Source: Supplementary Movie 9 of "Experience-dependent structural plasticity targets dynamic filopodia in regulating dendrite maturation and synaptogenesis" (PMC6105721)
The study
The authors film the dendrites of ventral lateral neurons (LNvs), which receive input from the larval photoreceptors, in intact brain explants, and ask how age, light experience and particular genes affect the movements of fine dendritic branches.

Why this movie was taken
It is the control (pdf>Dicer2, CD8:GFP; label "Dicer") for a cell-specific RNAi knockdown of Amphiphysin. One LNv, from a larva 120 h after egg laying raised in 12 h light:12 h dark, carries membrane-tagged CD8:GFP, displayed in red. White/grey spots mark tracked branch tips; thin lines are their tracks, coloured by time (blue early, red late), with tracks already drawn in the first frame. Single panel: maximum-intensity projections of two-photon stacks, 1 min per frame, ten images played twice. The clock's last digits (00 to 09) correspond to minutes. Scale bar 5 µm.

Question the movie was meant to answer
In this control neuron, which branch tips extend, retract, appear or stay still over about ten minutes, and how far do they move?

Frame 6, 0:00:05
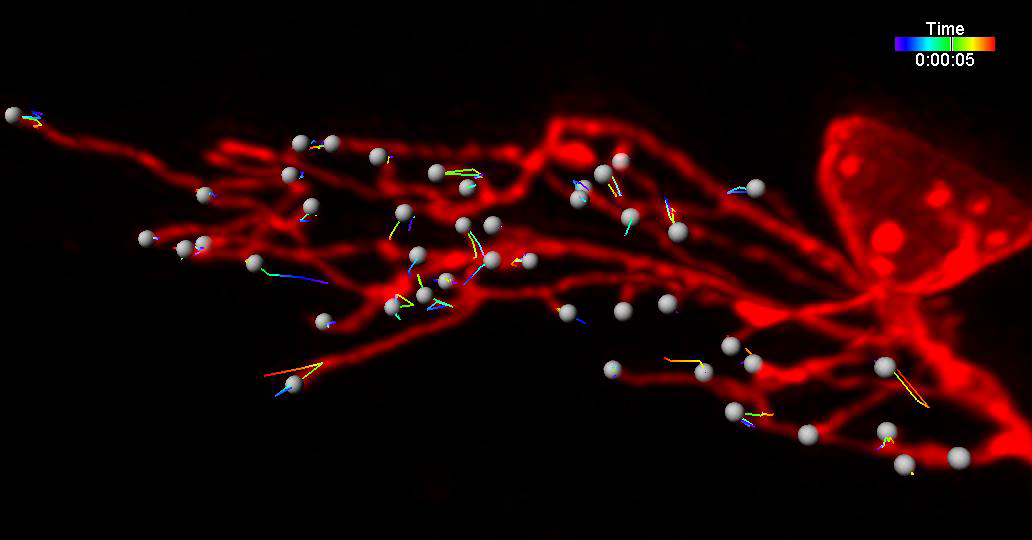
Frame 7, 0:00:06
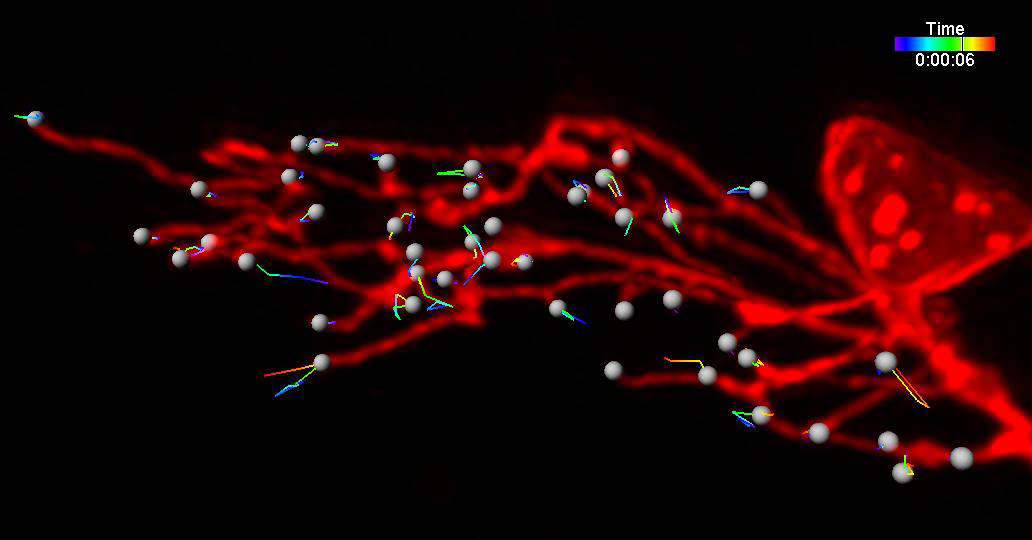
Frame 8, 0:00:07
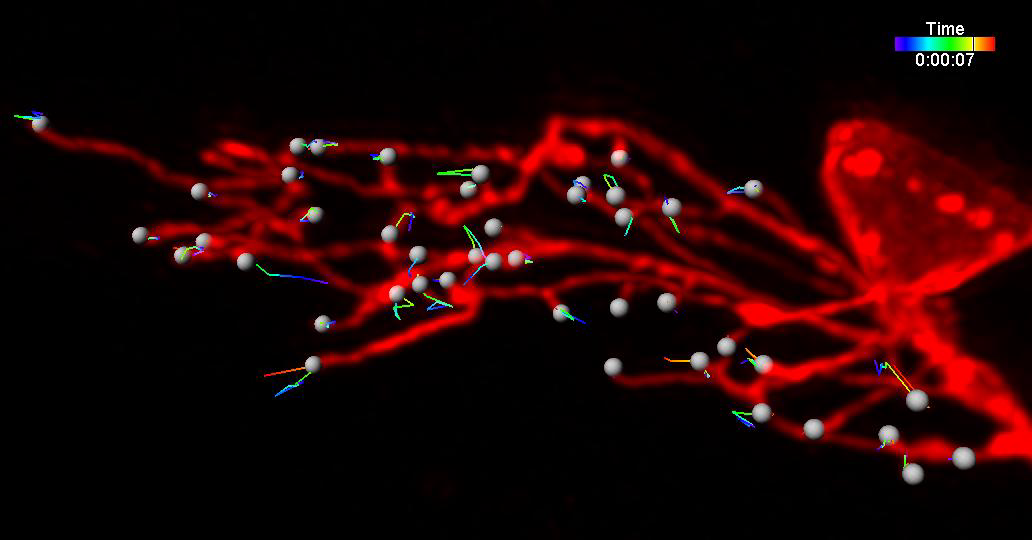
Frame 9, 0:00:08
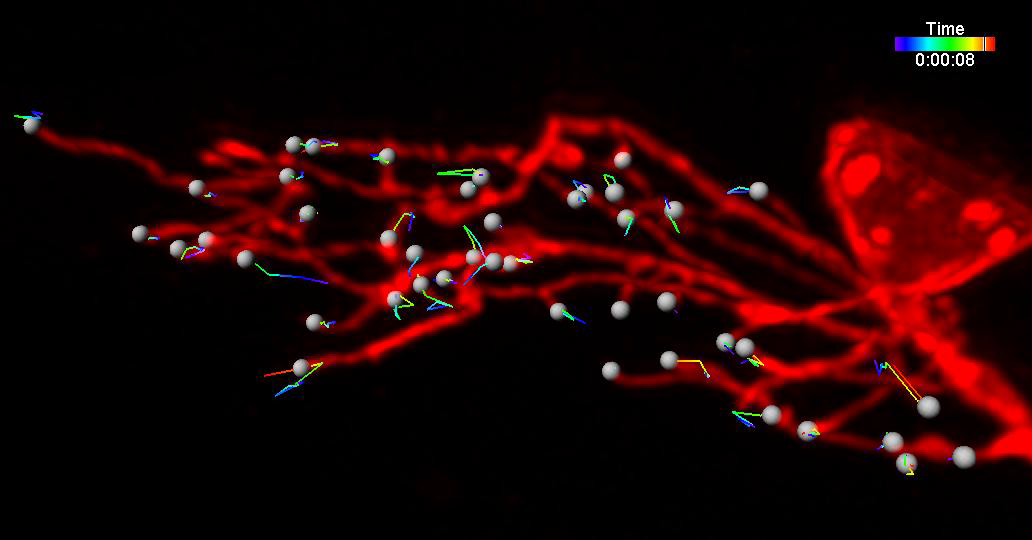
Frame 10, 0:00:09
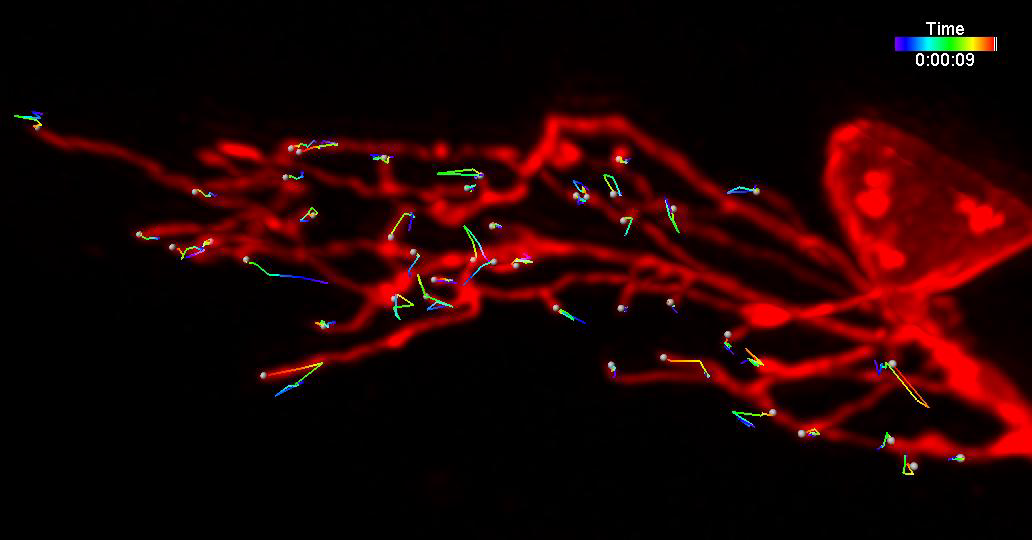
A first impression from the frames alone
The shaft thickens after its fastest retraction and slims as the tip regrows. Seen: after a retraction of about 1.3 µm at 0:00:06, several micrometres of shaft widen from about 0.3 to 0.5 µm and brighten at 0:00:07. The shaft stays thick at 0:00:08, then narrows to one swelling as the tip adds about 1.4 µm. Inference: membrane withdrawn from the tip may be held in the shaft and reused for regrowth, or a transport packet or volume change may pass through. The order of events suggests membrane storage but comes from one episode with saturated signal.

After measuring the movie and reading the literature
Branch stem brightens from its base, not tip
In one nerve-cell branch, filmed once, about 4 µm of stem nearly doubled in brightness a minute after the tip pulled back, starting from the base; this argues against stored tip membrane but cannot separate incoming material from a second thin branch lying on top.

This rests on one event in one branch of one neuron. It is absent from the two other neurons that could be tested (0 of 2).

Seen: the tip retracts 1.26 µm between frames 6 and 7 and regrows by frame 10. About 4 µm of shaft then brightens to 1.87 and 1.81 times normal in frames 8 and 9 and falls to 1.33 in frame 10, ending as one bright body. On 432 points along other thin branches the medians stay at 0.95-1.02, so this is not a general brightness change. The reported thickening is not supported: the line stays near 0.39-0.46 µm, and clipping explains most of the small rise.

The reader's cause, tip membrane stored in the shaft, fits poorly. The first extra signal is a stub at the base in frame 7, while the shaft beside the tip stays flat throughout. The excess is about two and a half times the visible tip loss, although both figures are limited by clipping and by the sphere over the tip. Some reuse during regrowth is not excluded, since the late shaft loss and tip gain are of the same order. A survey of retraction-like steps found no nearby brightening in 0 of 45, 0 of 45 and 0 of 18 steps in three neurons, but it also failed to flag this event's own retraction, so it does not count as a refutation.

Not tested: the cause. Two readings are nearly level. Material entering from the base explains the order and the isolated final body. But the front does not advance after frame 8 and recedes by frame 10, which speaks against steady travel. A second filopodium lying on the shaft explains the stub, the doubling, the spur and the receding front. Width does not exclude it if the two lines lie within about 0.15 µm. It explains the isolated body less well.

Movie 10, labelled AmphRNAi, shows this same event mirrored and does not match the AmphRNAi neuron of Fig. 6c. It is no repeat, and the file should be checked.

The paper measures tips only; Fig. 6c shows the final swelling without comment, and Supplementary Fig. 7 shows fixed tissue. The nearest paper opened, PMC5741660, describes waves that start at the neurite base with tip retraction and later advance. What would be new is only the setting, and a single saturated event cannot establish it.

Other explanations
(1) Second, untracked filopodium sprouting at the base and lying along the shaft, about 40%. For: stub, near-doubling, sharp end with spur, and front receding at frame 10. Width does NOT exclude it: two lines up to about 0.15 µm apart would give 11.8-12.2 px, as observed; a separation of 0.22 µm or more (13.8 px) is excluded in this view, and depth is untested. Against: the body is isolated in frame 10 with the proximal shaft near baseline; about 4 µm in 1 min is unusual (paper: most extensions under 2 µm).
(2) Tip membrane stored in the shaft and reused (first reader), about 8%. For: order of events; the frame 9 to 10 shaft loss (about 75k) is of the same order as the tip gain (about 58k, inflated by a shrinking sphere). Against: brightening begins at the base, skips the tip-side shaft, exceeds the visible tip loss. A general link was looked for: of retraction-like steps, 0 of 45 (Movie 9), 0 of 45 (Movie 5) and 0 of 18 (Movie 6) had nearby shaft above 1.15 at +1 or +2 min. This null is WEAK: the event's own retraction scored only 0.96 and 1.11, so the test fails to flag the known case; and only 4, 3 and 4 steps were 1 µm or more. It cannot refute a link.
(3) Focus, drift or per-stack deconvolution artefact, about 7%. Possible because stacks were drift-corrected and deconvolved; but 432 control points did not change together.

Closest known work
Nearest opened: PMC5741660 (keyword passages). Actin waves arise at the neurite base, move to the tip at 2-3 µm/min flaring the membrane; the growth cone retracts, merges with the wave, then advances. Same: base origin, tip retraction, then advance. Differs: cultured hippocampal neurites, 15-20 µm retractions, tracked waves that reach the tip; here one thin fly dendrite branch, no actin marker, no arrival at the tip.
PMC11661087 (keyword passages): travelling pearls, focal inflation and segment widening within minutes in zebrafish sensory axons. Same: minute-scale swelling in vivo. Differs: axons, super-resolution, no link to tip retraction in passages read.
Not opened (abstracts only): PMC10662761, PMC8960877, PMC5478281 on axon zippering, relevant to rival 1.
Left as new: only the setting (a fine terminal dendrite of a central fly neuron), from one ambiguous event.

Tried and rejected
First profile script failed. In my first draft I used the annulus test as if it had a positive control; the flagged step was a 0.3 µm extension-like step, not the retraction, so that claim is withdrawn. I also counted a near-empty background box as a control; replaced by 432 branch points. One of the two usable boxes, the mid-right shaft, went from 30 to 33 at frame 8. Line width as evidence against an overlying filopodium: withdrawn. Elongated-brightening scan: hits in Movie 6 were soma or crossing trunk; none in Movies 5 or 1. Movie 10 as an RNAi repeat: rejected; as a depth test: tilt not measured well enough.

